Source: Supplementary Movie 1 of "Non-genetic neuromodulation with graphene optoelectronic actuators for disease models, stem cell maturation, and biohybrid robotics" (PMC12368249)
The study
The authors coat glass coverslips with flakes of reduced graphene oxide, a material that absorbs light across the visible range, grow unmodified neurons on them, and test whether light shone on the graphene affects the cells' activity.

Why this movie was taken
It belongs to the wide-field tests, in which the whole field is illuminated rather than one cell. The cells are 3-month-old neuronal cultures derived from human induced pluripotent stem cells, on graphene; the cell line is not stated for this movie. In these assays cells are loaded with Fluo-4, a calcium dye that brightens when calcium rises. Weak blue light excites the dye, and a separate, stronger light outside the dye's absorption range (638 nm in the wide-field set-up) is the stimulus. Single greyscale panel with dark side borders. No clock, scale bar or stimulus mark is seen in the first and last frames. Wide-field movies were acquired at 30–50 frames per second with a 20x lens; this file's playback speed and pulse times are not stated. About half its frames are repeats.

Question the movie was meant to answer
Does fluorescence change in these cells during the recording and, if so, in which cells and when?

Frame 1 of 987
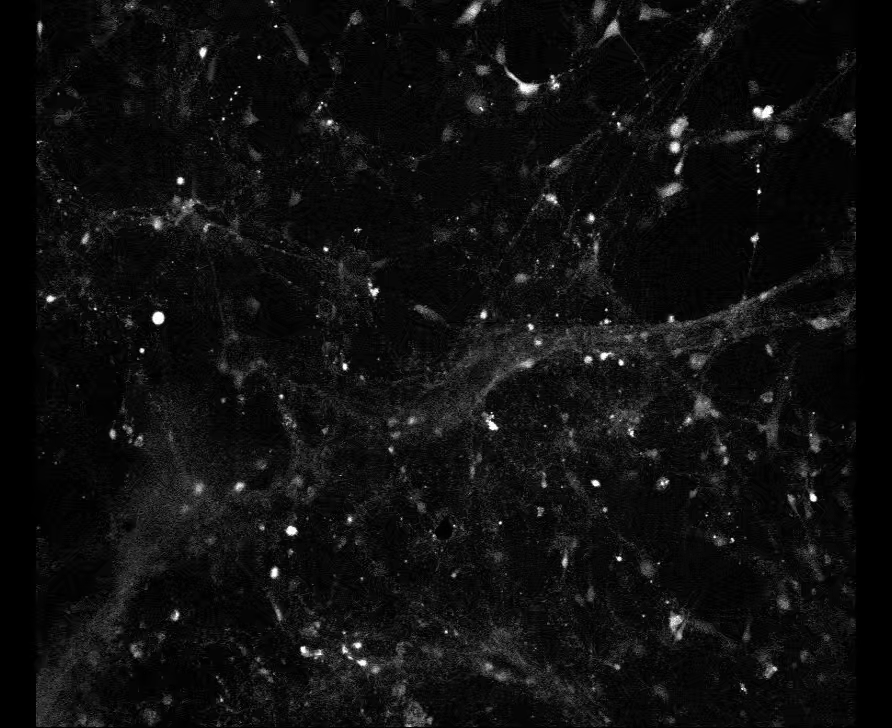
These human iPSC-derived neurons have had three months to build a network on light-absorbing reduced graphene oxide. Scattered somata send out thin, beaded neurites, and many processes have bundled into a thick tract that crosses the culture. At its frayed end the tract breaks into fine strands, and only a sparse bridge of neurites links it to a separate hazy, probably multilayered mass of neurites and cells. Some flat or spindle-shaped cells may be glia or progenitors, but Fluo-4 does not identify cell type.

In neurons generally, resting cytosolic calcium is kept near 100 nM by pumps and exchangers. An action potential opens voltage-gated calcium channels, calcium enters within milliseconds, and Fluo-4 brightens and then fades over hundreds of milliseconds to seconds as calcium is cleared. Synapses can spread firing between cells. The experiment asks whether light absorbed by the graphene can trigger this in unmodified cells, perhaps by photoexcited charge at the membrane interface or by local heating.

At this moment most somata and the tract are dim, consistent with low calcium, while a few cells are bright. One frame cannot show whether those are active, since dye loading and cell thickness also set brightness. The small, round, very bright bodies are probably dying cells or debris with high calcium or trapped dye. This is the reference against which any transient must be judged.

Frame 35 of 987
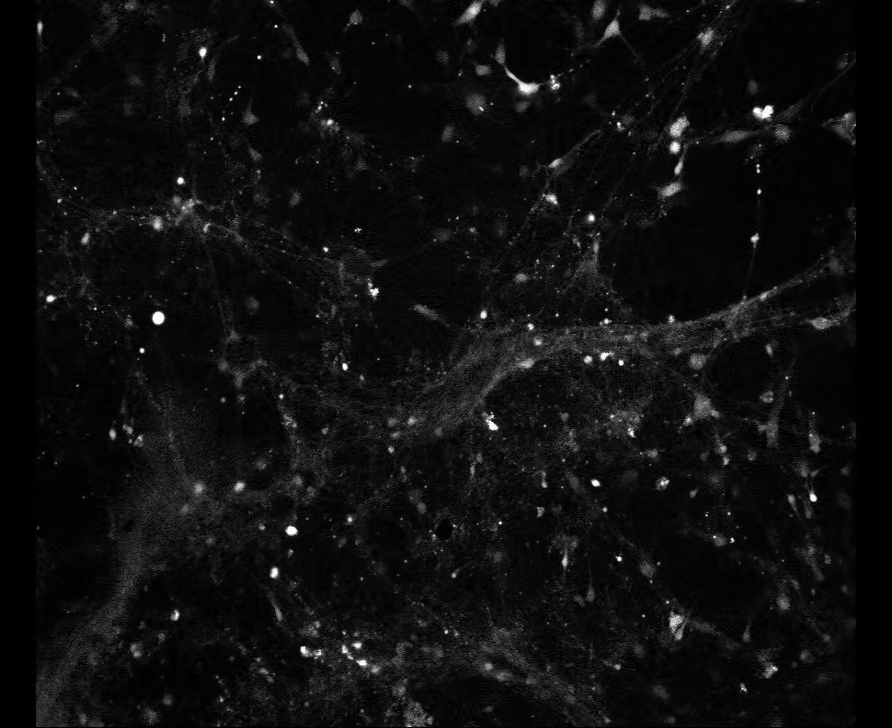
The network stays quiet over this interval: no soma, neurite or stretch of the tract shows a Fluo-4 rise that stands out from frame-to-frame flicker. The slight differences in the faint neurite mesh and the hazy mass are grain and compression, not calcium signals.

The cells that were bright at the start, including the elongated one with a curved process and the cluster beside the thin neurite bundles, keep the same brightness. This makes it less likely that they were caught in a brief transient, and favours heavier dye loading, greater thickness or steadily raised calcium. The small, round bright bodies are equally constant, as expected of dying cells or debris.

Calcium entry and clearance are probably in balance in most cells. The silence is weak evidence, though: the stretch may last only a second or so, slow cultures can pause far longer between bursts, and single spikes may be too small to see. Nor can we tell whether a stimulus has been given yet.

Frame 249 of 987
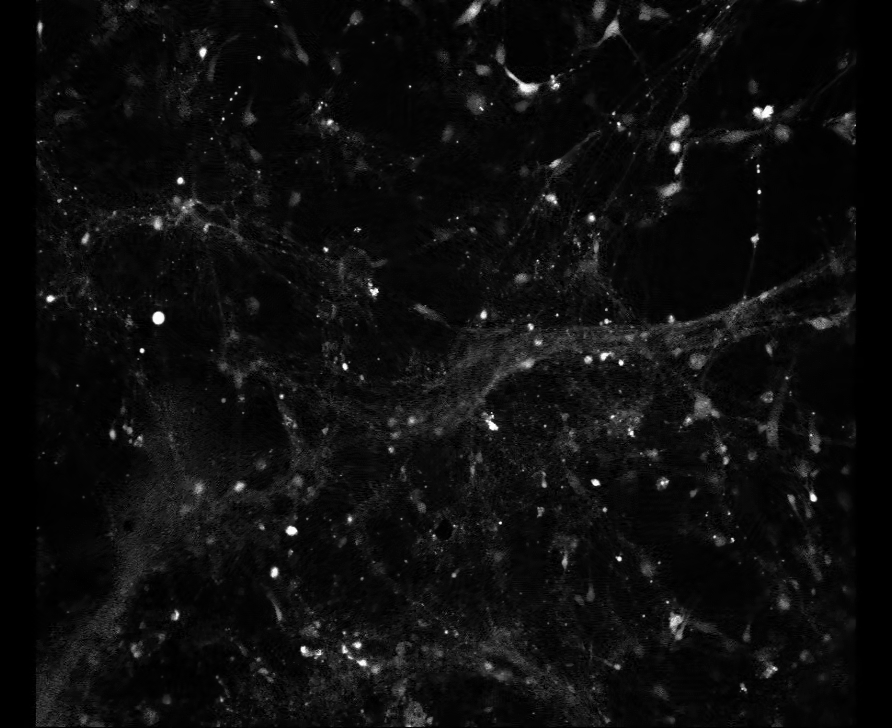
The network is still at rest: the hazy mass, the thick tract and the neurite mesh go through no abrupt Fluo-4 rise anywhere in this long interval. Calcium entry and extrusion therefore seem balanced at the level this dye can report, and nothing yet looks like a response to light.

The elongated cell with the curved process keeps its brightness to within about 1%, so it is unlikely to be in the slow decay of a transient; heavy dye loading, thickness or chronically raised calcium fit better. The tract and the neurite mesh fade by a few per cent, and the cell-free gaps lose about as much signal, so this is probably a falling background with mild bleaching rather than calcium leaving the cytosol.

One bright two-lobed body beside the thin neurite bundles does change shape: its side lobe brightens while its main body dims, with its total signal down by only about 3%. This looks like movement or blebbing of one or two cells, not a calcium transient.

If the file keeps the acquisition timing, the interval covers only a few seconds. Small signals from single spikes could be missed.

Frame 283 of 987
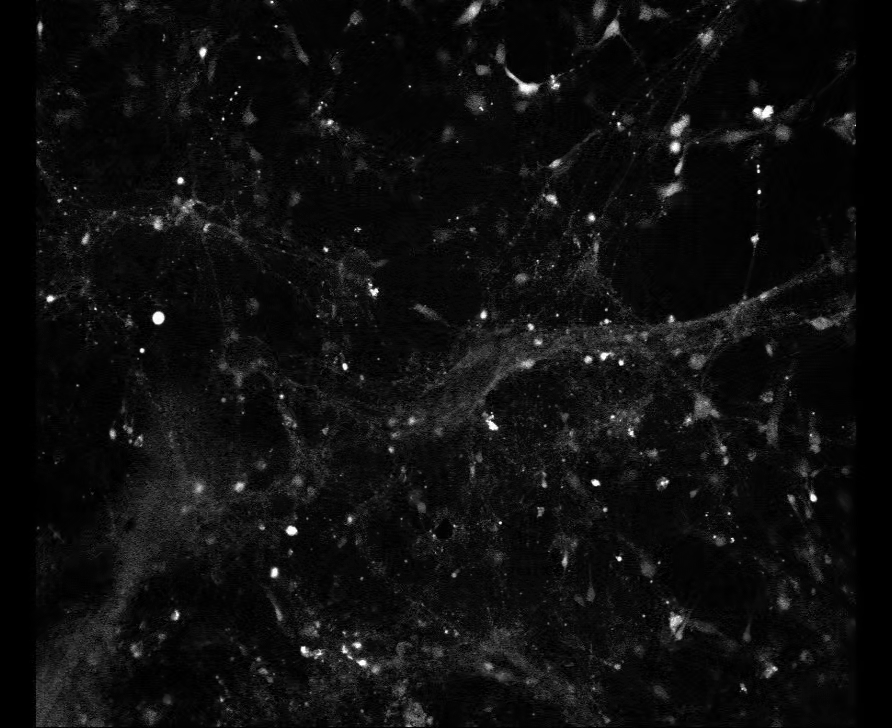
The hazy mass and the broad neurite band leading from it brighten abruptly, the first clear change of the recording. At frame 251 the mass is suddenly about 40% above rest; it holds that level through frame 255 and is back at rest by frame 257. The soma embedded in it and bodies along its edge rise in the same step. The thick tract gains about a tenth, the mesh slightly less, and the bright elongated cell and round bodies scarcely change. A second rise is just starting at frame 283.

Synchronous calcium entry into a dense neurite mass could brighten it all at once with no travelling front. But Fluo-4 in neurons generally rises fast and fades slowly as pumps and exchangers work, whereas this rise has a flat top and stops as sharply as it starts. That looks more like something switched on and off, such as stimulus light, or a glow it excites, reaching the camera from thick tissue or graphene. A calcium rise hidden under such a signal cannot be excluded, and one event does not show a rhythm.

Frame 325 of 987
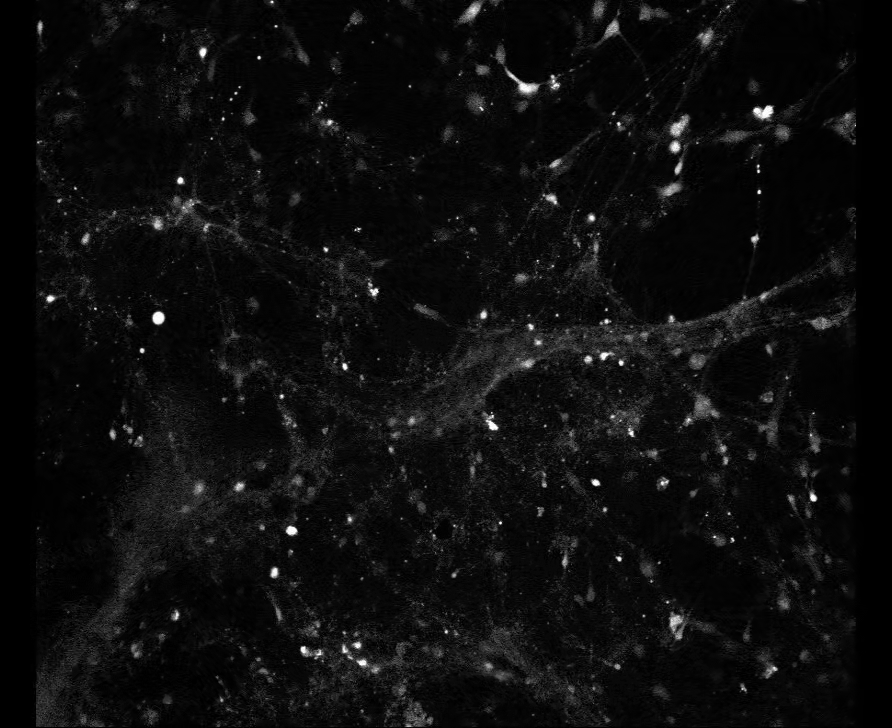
The hazy mass brightens twice more, each time by about half its resting signal: from frame 283 to 289, and again from 317 to 323. With the first rise, the onsets fall some 33 frames apart. In both events the leading band, the embedded soma and the edge of the ring-like neurite cluster rise together, and small bodies along the outer edge of the mass, nearly invisible at rest, appear. The thick tract and mesh gain about a tenth, and cell-free gaps near the mass also glow.

The signal again reaches a plateau within one or two new images and disappears as fast. A burst spreading through synapses would be expected to recruit cells over a range of times and leave calcium to be cleared, but I see neither a front nor a tail. The even spacing and the square shape suggest an outside clock, so these are probably the light pulses. The brightening may then be mainly stimulus light, scattered or re-emitted by thick tissue or graphene; calcium entry in the mass remains possible beneath it. Between pulses the network is at rest.

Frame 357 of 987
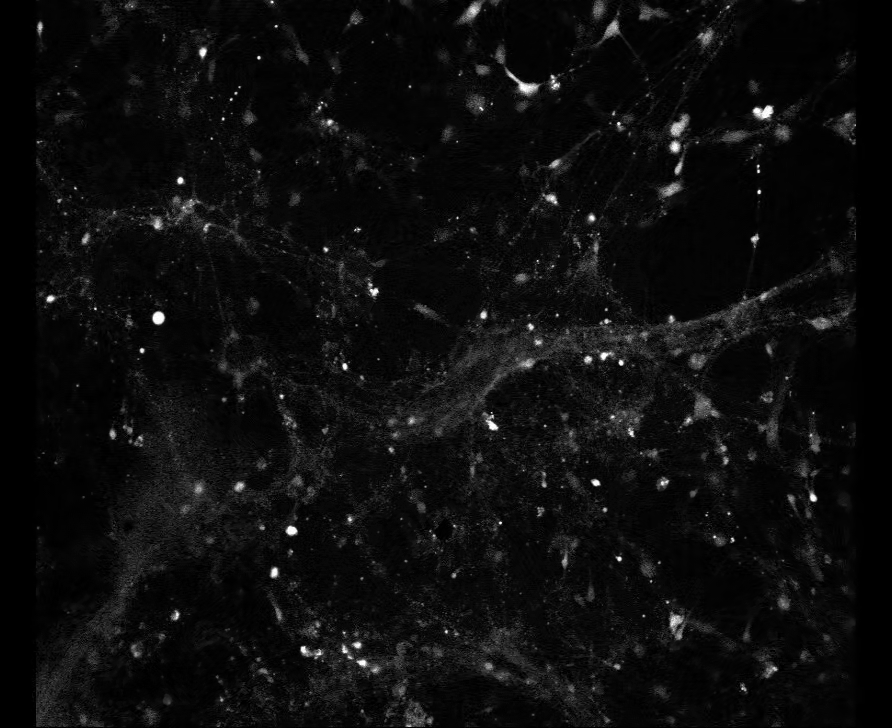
The network rests for most of this interval, then the hazy mass brightens a fourth time, by about 40%, from frame 351 to 355 and is at rest again at 357. It comes about 33 frames after the last onset, so the spacing holds. The leading band, the embedded soma and the bodies at the edge of the mass rise and fall in step, the tract and mesh faintly.

The rise is smaller than the two before it, so the system is not building up from pulse to pulse. Its constant timing and abrupt end are hard to get from spontaneous bursting, in which intervals usually vary, or from Fluo-4 calcium clearance, which in neurons generally leaves a decaying tail. A timed light source explains both. Whether the extra signal is the light itself or a calcium response confined to the pulse cannot be told from timing alone, but no soma stays bright afterwards, and the elongated cell and round bright bodies hardly change at all.

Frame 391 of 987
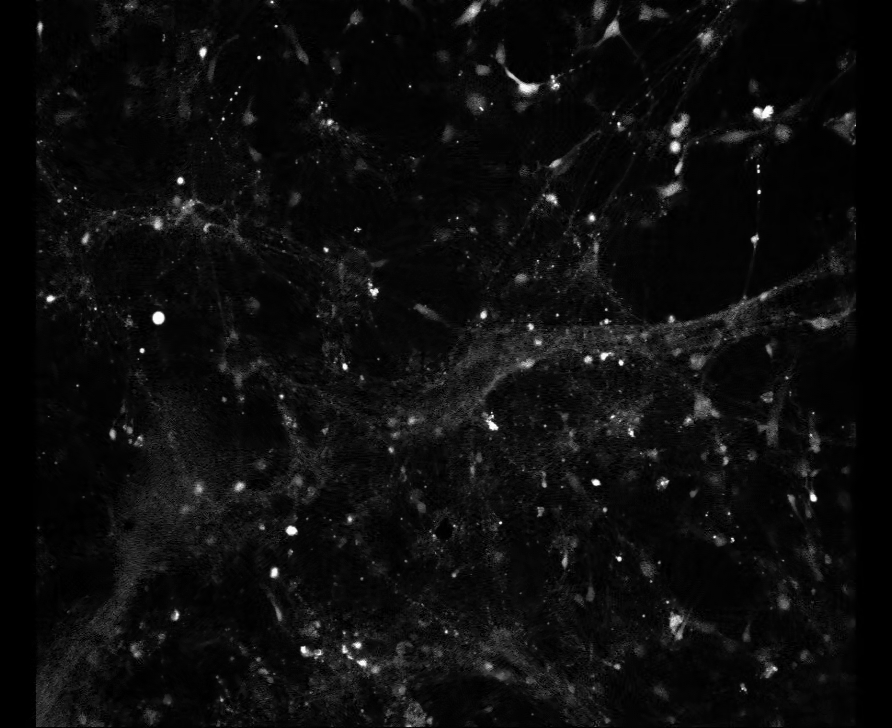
The hazy mass and its leading band brighten a fifth time, from frame 383 to 389, by just under 40%, and are at rest by 391. This is the smallest rise so far, yet it arrives on the same beat of about 33 frames. The embedded soma and the bodies at the edge of the mass follow the same step, and the tract and mesh gain slightly.

Steady timing with varying size fits a clocked light pulse whose brightness in the image varies, or a clocked stimulus to which the neurons respond unevenly. The absence of any decay still favours the first. The rest of the interval is quiet: the mass sits at its resting Fluo-4 level between pulses, so no calcium load is accumulating there that this dye can show, and no cell elsewhere goes through an evident transient of its own.

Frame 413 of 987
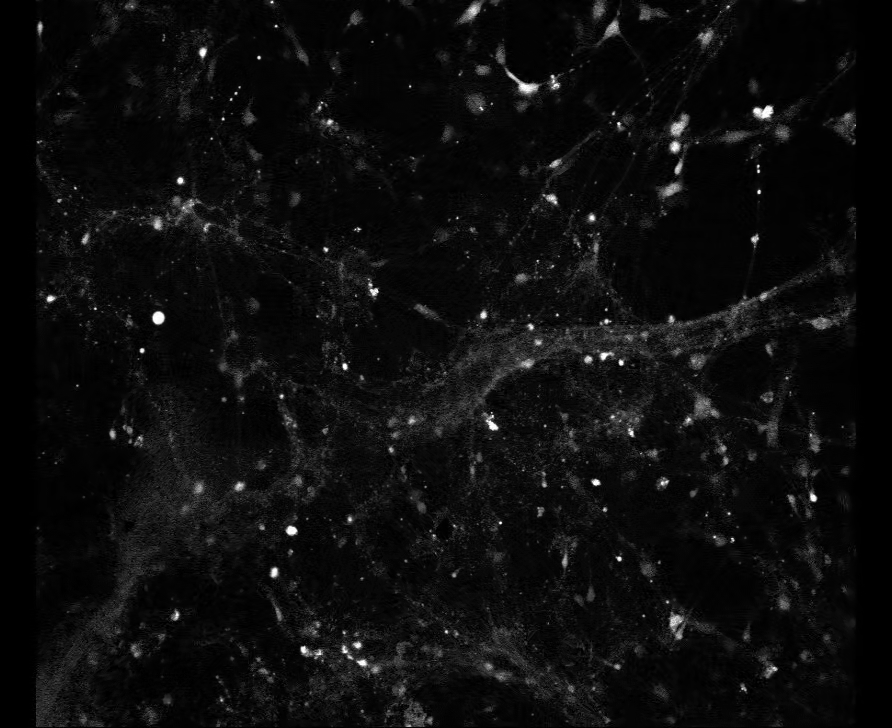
The network did not visibly change. The hazy mass, its embedded somata, the thick tract and the small somata and fine neurites below it all keep their resting Fluo-4 brightness, apart from the slow general fading. The interval lies between two beats: the last rise ended just before it began, and at 33-frame spacing the next is due shortly after it ends.

That silence is informative. If the rises were calcium transients at ordinary imaging speed, some residual signal should still be decaying in the mass just after each one, yet its level is flat from the start. Either calcium is cleared unusually fast on the time scale of this file, or most of the brightening is light present only during the pulse. Firing too small for this dye to show could still be going on.

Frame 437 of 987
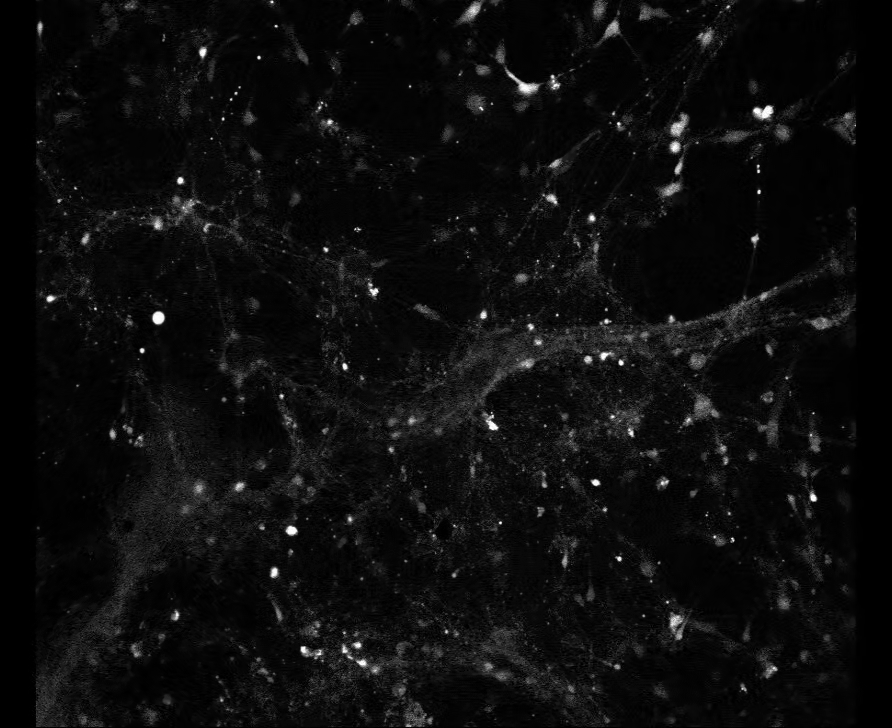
The hazy mass brightens a sixth time, on the beat, from frame 417 to 423, by a little over 40%. The whole mass, its leading band and the thin process running to the embedded soma rise together with no front, and all are at rest again by frame 425. The thick tract and the mesh brighten faintly at the same time; the elongated cell and the round bright bodies do not visibly join in.

Six rises now share one spacing, one length of about seven frames and one square shape, which rules out random noise and makes chance bursting improbable. A programmed train of light pulses is the likely pacemaker. The failure of the brightest dye-loaded cells to brighten in proportion shows that the blue excitation of Fluo-4 has not simply increased. The extra signal is therefore either light or glow added in certain places, or calcium in certain neurons. The flat top and the lack of a tail favour added light.

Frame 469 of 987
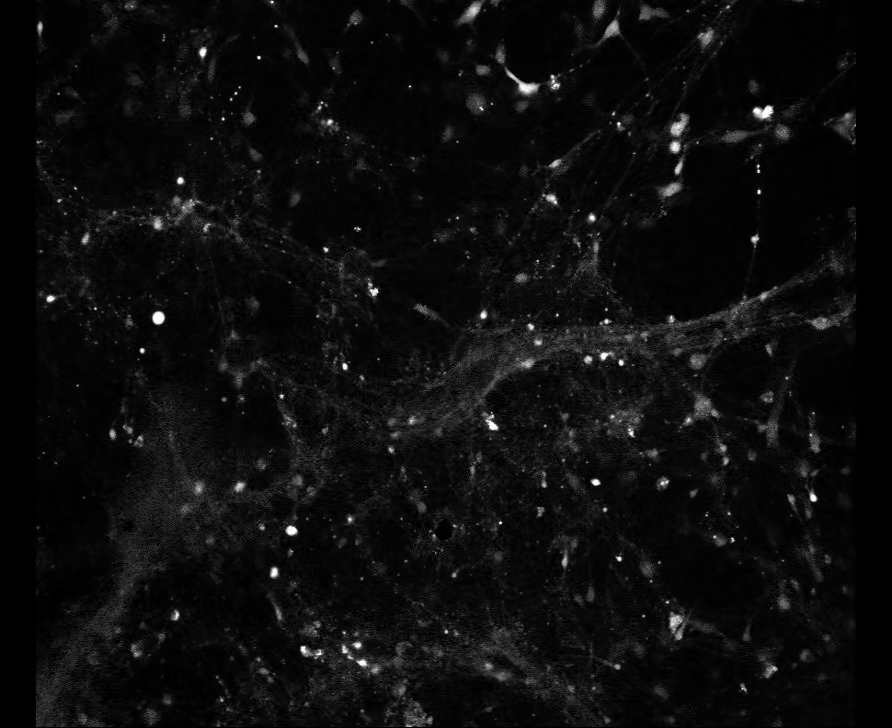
The hazy mass brightens a seventh time, from frame 451 to 455, by nearly half, and is fully at rest by 457. It keeps the beat of about 33 frames. The embedded somata, the edge bodies and the ring-like cluster beyond the mass rise and fall with it, and the tract and mesh gain faintly.

Video encoding happens to refresh at this moment, which coarsens the grain over the whole field, so the crisper neurites here are not extra evidence of calcium. It does not explain the brightening, which recurs on every beat whether or not the encoding changes.

The embedded somata keep no raised signal after the pulse, whereas a neuron that had fired would be expected to clear its calcium over many images. A light signal limited to the pulse remains the simpler reading, with a small calcium response beneath it not excluded.

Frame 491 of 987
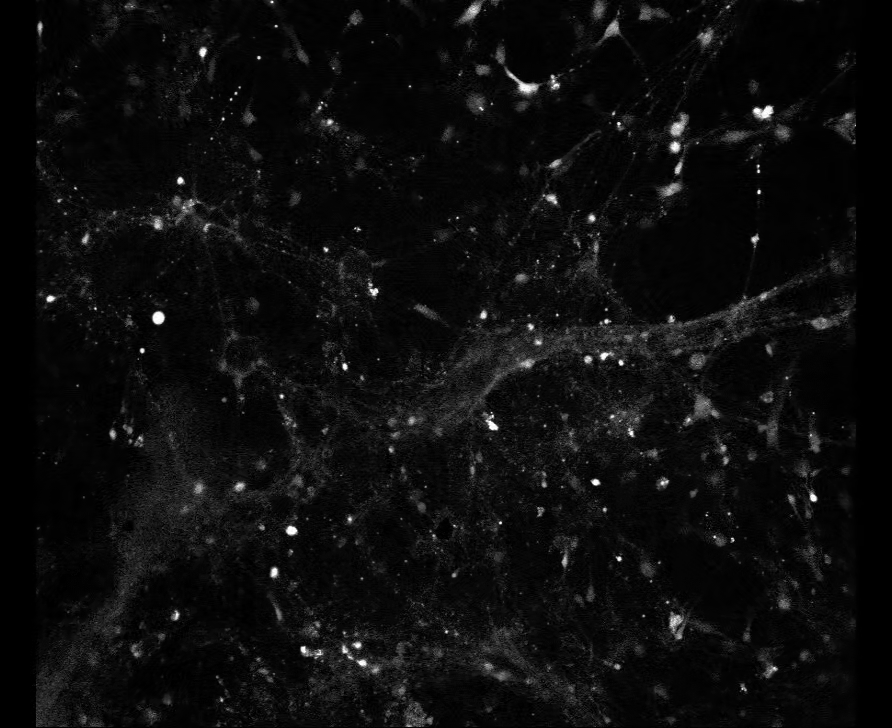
The hazy mass brightens an eighth time, from frame 483 to 489, by about 45%, and is back at rest at 491. The whole mass and the broad band leading from it rise within two new images, stay level, then fall in one, with no front passing through the tissue. Its embedded somata and edge bodies follow the same course; the thick tract and the mesh brighten slightly, and the elongated cell hardly at all.

The onset can look stepped in one event and the end stepped in another. A fixed pulse sampled at slightly different moments by successive images would do this, so it need not mean that the cells respond more slowly on some beats. The regularity strengthens the case for a light-pulse train. It does not turn the rise into a neuronal response, because calcium signals reported by Fluo-4 generally outlast their trigger and this one does not.

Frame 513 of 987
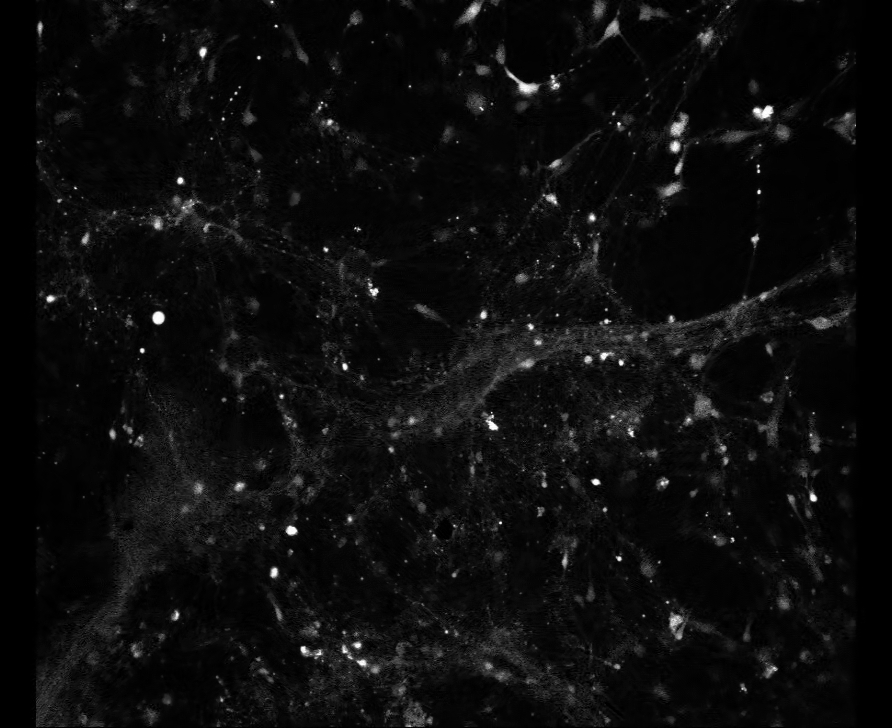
The network did not visibly change. The hazy mass, its leading band and its embedded somata stay at their resting Fluo-4 level, and the thick tract, the sparse mesh below it and the bright elongated cell show no transient, so calcium entry and clearance still appear balanced. The faint differences in the tract and mesh are changes in grain.

This is the gap between two beats, with the next due just after frame 513, so the quiet neither breaks nor tests the rhythm. It does show again that the mass returns completely to rest after a pulse. Just past the midpoint of the file, everything that has brightened has done so only during the pulses, and no cell shows an evident transient outlasting one, although single spikes could be too small to see.

